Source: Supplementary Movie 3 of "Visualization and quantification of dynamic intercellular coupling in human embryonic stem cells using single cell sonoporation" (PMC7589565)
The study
The authors attach RGD-coated microbubbles to cultured H9 human embryonic stem cells and apply one short ultrasound pulse (1.25 MHz, about 8 µs, 0.4 MPa). The pulse drives the bubble to open a transient pore in the membrane of the cell carrying it (sonoporation). They use this to load dye or calcium into chosen cells and study exchange between cells.

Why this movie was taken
It is the recording behind the figure used for a one-dimensional diffusion model. One cell carrying a microbubble was targeted, with propidium iodide (PI, 668 Da, 100 µM) in the medium. PI does not cross intact membranes and fluoresces red once it binds nucleic acids inside a cell; nuclei are expected to stain more strongly than cytoplasm. Only the red PI channel appears, as a single panel on black, with no bright-field view, labels, clock or scale bar. The setup used a 20x objective. Frame interval, scale and the frame of the pulse are not given; many of the 117 frames are repeats (about 58 distinct).

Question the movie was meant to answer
Where does PI fluorescence appear over time, and how does its distribution change?

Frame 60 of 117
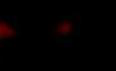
Human embryonic stem cells grow in contact with one another, each cell sealed by a plasma membrane that keeps PI out. A microbubble bound through RGD to integrins on one cell converts a microseconds-long ultrasound pulse into a local membrane pore. PI can then diffuse in, bind RNA in the cytoplasm and DNA in the nucleus, and fluoresce, until the membrane reseals; in other sonoporated cells that typically takes less than a minute (PMC7933147). The experiment asks how PI spreads from the entry site, and perhaps into neighbours, since gap junctions generally pass molecules below about 1 kDa.

PI has just entered: the field carries no signal through frame 59, and at this frame nucleic acid is stained in two separate places at once, a brighter one cut off by the edge of the field and a dimmer, compact one. A membrane was therefore breached between these two frames, presumably by the pulse. The spots are not nuclei of cells that died earlier, which would already have been stained. Each could be a place where dye enters, or one could be dye arriving from an entry site outside the view. The space between shows no PI, but the display's black cut-off may hide weak cytoplasmic staining, so this does not show that the cells there are excluded. One frame cannot tell one cell from two.

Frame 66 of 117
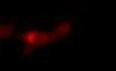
PI is now spreading through a continuous stretch of cytoplasm and collecting on a strong binding site within it. From the earlier compact spot, PI fluorescence brightens at frame 61 and then extends inward as a narrow band. Faint signal also appears beside the edge spot and moves inward; the two fronts close the dark gap. The edge spot loses about a third of its signal by frame 62 and then holds level, while the compact spot holds until about frame 64 and only then begins to dim. A focus between them becomes the brightest point and a weak side branch appears.

This fits PI present at two places along an elongated cell or its processes, then diffusing inward. The central focus is probably the nucleus, where dense DNA holds the dye. The early drop at the edge spot suggests redistribution after a burst of influx, perhaps cut short by resealing; bleaching should have continued past frame 62, so it explains the drop poorly. Total PI signal roughly triples over these frames, so dye is still entering the view or becoming brighter as it binds. Without visible cell borders, passage between coupled cells remains possible.

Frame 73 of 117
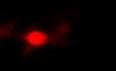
The nucleus is now loading with PI and acting as the main sink for the dye. Staining begins at the end nearer the field-edge spot and sweeps across an oval: the near end is bright by frame 68 and the middle by about frame 70, while the far end is still only partly stained at frame 73. The focus I called the nucleus was therefore only its first-stained end. A directional sweep fits dye arriving mainly from that side and being slowed by abundant DNA sites, so it occupies the nearest ones first.

The nucleus takes most of the signal gained in this interval, yet the surrounding cytoplasm is not drained. The field-edge staining stays level, the connecting bands on both sides of the nucleus hold or rise slightly, and the side branch brightens and then persists. Only the compact spot dims, by roughly a fifth. So the cytoplasm looks like a conduit whose losses to nuclear DNA are replaced, through continued entry or flow from outside the view. Dye from the compact spot may also feed the nucleus. Resealing cannot be inferred from these signals. The oval's core is saturated, so late uptake is hard to judge. No second nucleus lights up.

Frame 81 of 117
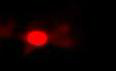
The nucleus is finishing its uptake of PI, slowly now that most of its span is stained. Its far end, opposite the field-edge spot, fills last and its outline sharpens, fitting dye reaching the last free DNA sites. The slight apparent enlargement probably reflects this filling and signal saturation rather than swelling.

Beyond that far end, PI is spreading into a new region. The compact spot where dye seemed to enter stops dimming at about frame 73 and then stays nearly level. A separate patch beside it, barely stained at frame 73, brightens steadily from about frames 74–75, and the stretch joining it to the nucleus gains about 40%, turning the weak staining there into a forked fan. So PI supply on this side now exceeds what the nucleus captures. It could come around or through the nucleus as its DNA sites fill, from the compact spot, or through a small residual leak. The patch may be another lobe of the same cell or a coupled neighbour; without borders or a second bright nucleus, transfer remains unproven.

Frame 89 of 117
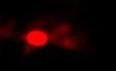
PI is now accumulating in the cytoplasm beyond the nucleus's far end, on both arms of the forked region. They brighten steadily and together, along with the stretch joining them to the nucleus; the arm that was fainter gains most, forming a broad patch that reaches slightly farther out and takes about a third of all the signal gained. A faint region flanking the nucleus also nearly doubles. Meanwhile the nucleus keeps its outline, and the field-edge staining shows no comparable gain.

The compact spot, level until now, is clearly gaining dye again, so nothing here shows that dye supply on that side has ended. One explanation is that nuclear DNA sites are nearly full, leaving more PI free to pass around the nucleus and bind RNA. But both arms are brighter at their outer parts than midway to the nucleus, which suggests RNA-rich or thicker cytoplasm, or continued local entry. Saturation hides any loss from the nucleus. The broad patch could be a coupled neighbour, but no distinct second nucleus has formed.

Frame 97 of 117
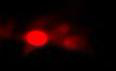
PI is now collecting most strongly in one place beyond the nucleus: the broad patch that stained late. The two arms no longer gain together. The patch brightens steadily, with its strongest staining toward the nucleus and weaker signal spreading outward, while the arm at the earlier compact spot gains little. The faint region flanking the nucleus also brightens by about a third. The nucleus and field-edge staining show no clear change.

The patch outshines the stretch joining it to the nucleus, so it probably holds more binding sites or is thicker, retaining dye that arrives by diffusion. This weakens the idea that PI is simply overflowing evenly into the cytoplasm, although the flanking gain shows that uptake is not confined to the patch. The patch could be a second nucleus starting to load, in a neighbour coupled by gap junctions or a cytoplasmic bridge; the slow rise, compared with the first nucleus's rapid sweep, would suit a restricted supply. However, RNA-rich cytoplasm or a local membrane leak would also fit. The patch's straight near border is compression, so it is not evidence of a cell boundary, and no nuclear outline is resolved.

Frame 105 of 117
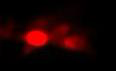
PI is still loading into the whole broad patch beyond the nucleus, now about half of all the signal gained in view. The end facing the stained nucleus remains brightest, but the middle and outer parts rise by as large a fraction or larger, so the patch is filling outward rather than concentrating dye at one end. The rise is steady across the interval. The faint region flanking the nucleus also gains about a fifth. The arm at the earlier compact spot gains very little, the first nucleus keeps its outline, and the field-edge staining fluctuates without a lasting change.

Filling that starts nearest the first nucleus and proceeds outward resembles the early loading of that nucleus, where the nearest dense sites filled first. It fits a second nucleus being stained from the direction of the first, with PI probably arriving through gap junctions or a cytoplasmic bridge. A leak at the patch's outer edge fits less well, since the outer side remains weakest, but a leak near its bright end would look similar. RNA-rich cytoplasm also remains possible, because no closed nuclear outline has formed. The first nucleus is saturated, so whether it is giving up dye to the patch cannot be judged.

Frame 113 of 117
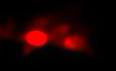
The broad patch beyond the first nucleus is still loading PI, and its end facing that nucleus remains the brightest part. That end approaches the first nucleus's displayed brightness at its peak, but the middle of the patch gains almost as much signal and is catching up: it had about two thirds of the bright end's signal at frame 97 and has three quarters now. The region flanking the first nucleus brightens by about a fifth, and the arm at the earlier compact spot and the cytoplasm on the field-edge side of the nucleus rise slightly; only the outermost edge staining stays level. Uptake is therefore strongest in the patch but not confined to it.

The shrinking contrast within the patch fits binding sites filling outward from the nucleus-facing end, as in the first nucleus but far more slowly. Slow supply through gap junctions or a cytoplasmic bridge to DNA in a second nucleus could explain this. Denser binding sites at the bright end could also contribute, and its peak is nearing saturation, which would flatten the contrast. With no closed nuclear outline, transfer into a neighbour remains plausible but unproven, and a slow local leak still fits.

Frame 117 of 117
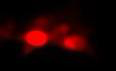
The broad patch is still taking up PI as the recording ends, so the dye has not reached a steady distribution. Its bright end, facing the first nucleus, gains only a little more, while the middle and outer parts gain by a larger fraction, so staining within the patch keeps evening out; the middle now has about four fifths of the bright end's signal. The edge of the bright zone shifts in steps with compression, so its speed cannot be read. The region flanking the first nucleus gains about an eighth, the arm at the earlier compact spot barely changes, and the first nucleus and field-edge staining show no clear change.

Continued gain here fits slow delivery to a region rich in binding sites, probably DNA in a second nucleus, though RNA-rich cytoplasm remains possible. Together with the first nucleus's fast sweep, this suggests two regimes: rapid loading near the main supply, then slow, restricted filling farther away. Gap junctions or a cytoplasmic bridge could impose that restriction, but so could a small persistent leak. The parallel rise of the flanking region shows that slow gain is not unique to the patch. Without cell borders or a closed second nuclear outline, transfer between cells remains unproven.

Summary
The plasma membrane normally excludes PI. Sonoporation opens a local pore, and PI that enters diffuses and fluoresces where it binds RNA or DNA, so the signal reports bound dye more than free dye. Time is in frames only because the interval is unknown.

The field is dark through frame 59. At frame 60, PI appears in two separate sites, one at the field edge and one compact, so entry began between these frames. By frame 66, staining has spread inward from both and joined across the gap. The edge site drops by a third within two frames and then stays level; the compact site dims until about frame 73 and later regains more than it lost. From frame 63 an oval, probably a nucleus, stains from the end nearer the field edge and fills by about frame 81. From about frames 74–75, PI accumulates in a forked region beyond the nucleus, and both arms gain by frame 89. Thereafter one arm's broad patch dominates, brightest at its nucleus-facing end but evening out, and is still gaining at frame 117. Dense DNA probably captures PI quickly near the main supply, while distant sites fill slowly. Neither the pulse nor resealing is directly visible.

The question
The movie answers this partly. It clearly shows the sequence: darkness (to 59), two sites (60), a joined band (66), a bright probable nucleus (63–81), a forked distal region (89), then a dominant late patch (97–117). Total signal grows about tenfold and is still rising at the end, so this is continued gain at strong binding sites, not a fixed amount of fluorescence moving away from the first sites. Continued entry, flow from outside the view, or brightening as dye binds could each contribute.

It does not show where the pore was, when it closed, or whether PI entered another cell, because cell borders, bubble and pulse are not visible. The authors describe intracellular diffusion followed by gap-junction transfer, which fits the late patch, but no junction is visible here. Saturation hides nuclear changes, including any loss to the patch, and the unknown interval and scale prevent a diffusion coefficient. Binding and branching also complicate a one-dimensional reading.

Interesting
1. The late patch gains almost linearly for about 40 frames after the first nucleus begins to saturate. In the same study's Movie S1, a nucleus beyond an already stained neighbour rises in the same slow way, so a second coupled nucleus is the favoured reading; RNA-rich cytoplasm or a slow leak still fits. Confidence is moderate. Label membranes and DNA, then compare wild-type with connexin-43-deficient cells, since losing connexin 43 depletes dye transfer in human iPSCs (PMC8773696). The broad blocker carbenoxolone reduces that transfer (PMC5428559) but has been reported to kill human iPSCs (PMC8773696). A cytoplasmic bridge should persist.

2. PI first marks two separated sites in the same frame. One bubble might perturb the membrane at two places, or one site might be a connected cell loaded from outside the view. The nucleus here takes several frames to fill, whereas in Movie S1 the first nucleus to stain saturates within about two frames, so this nucleus may lie far from the pore or even in a neighbour; the frame intervals may differ. Confidence in two entry points is low. Image bubble and membrane at high speed, with a calcium reporter to mark entry.

3. A faint region flanking the first nucleus roughly doubles between frames 89 and 117. Slow gain is therefore not confined to the broad patch, which weakens the case for selective retention there. It could be perinuclear RNA, another cell or residual influx. Confidence in the gain is moderate, in its cause low. Wash PI out after the pulse: continued gain would favour internal redistribution.

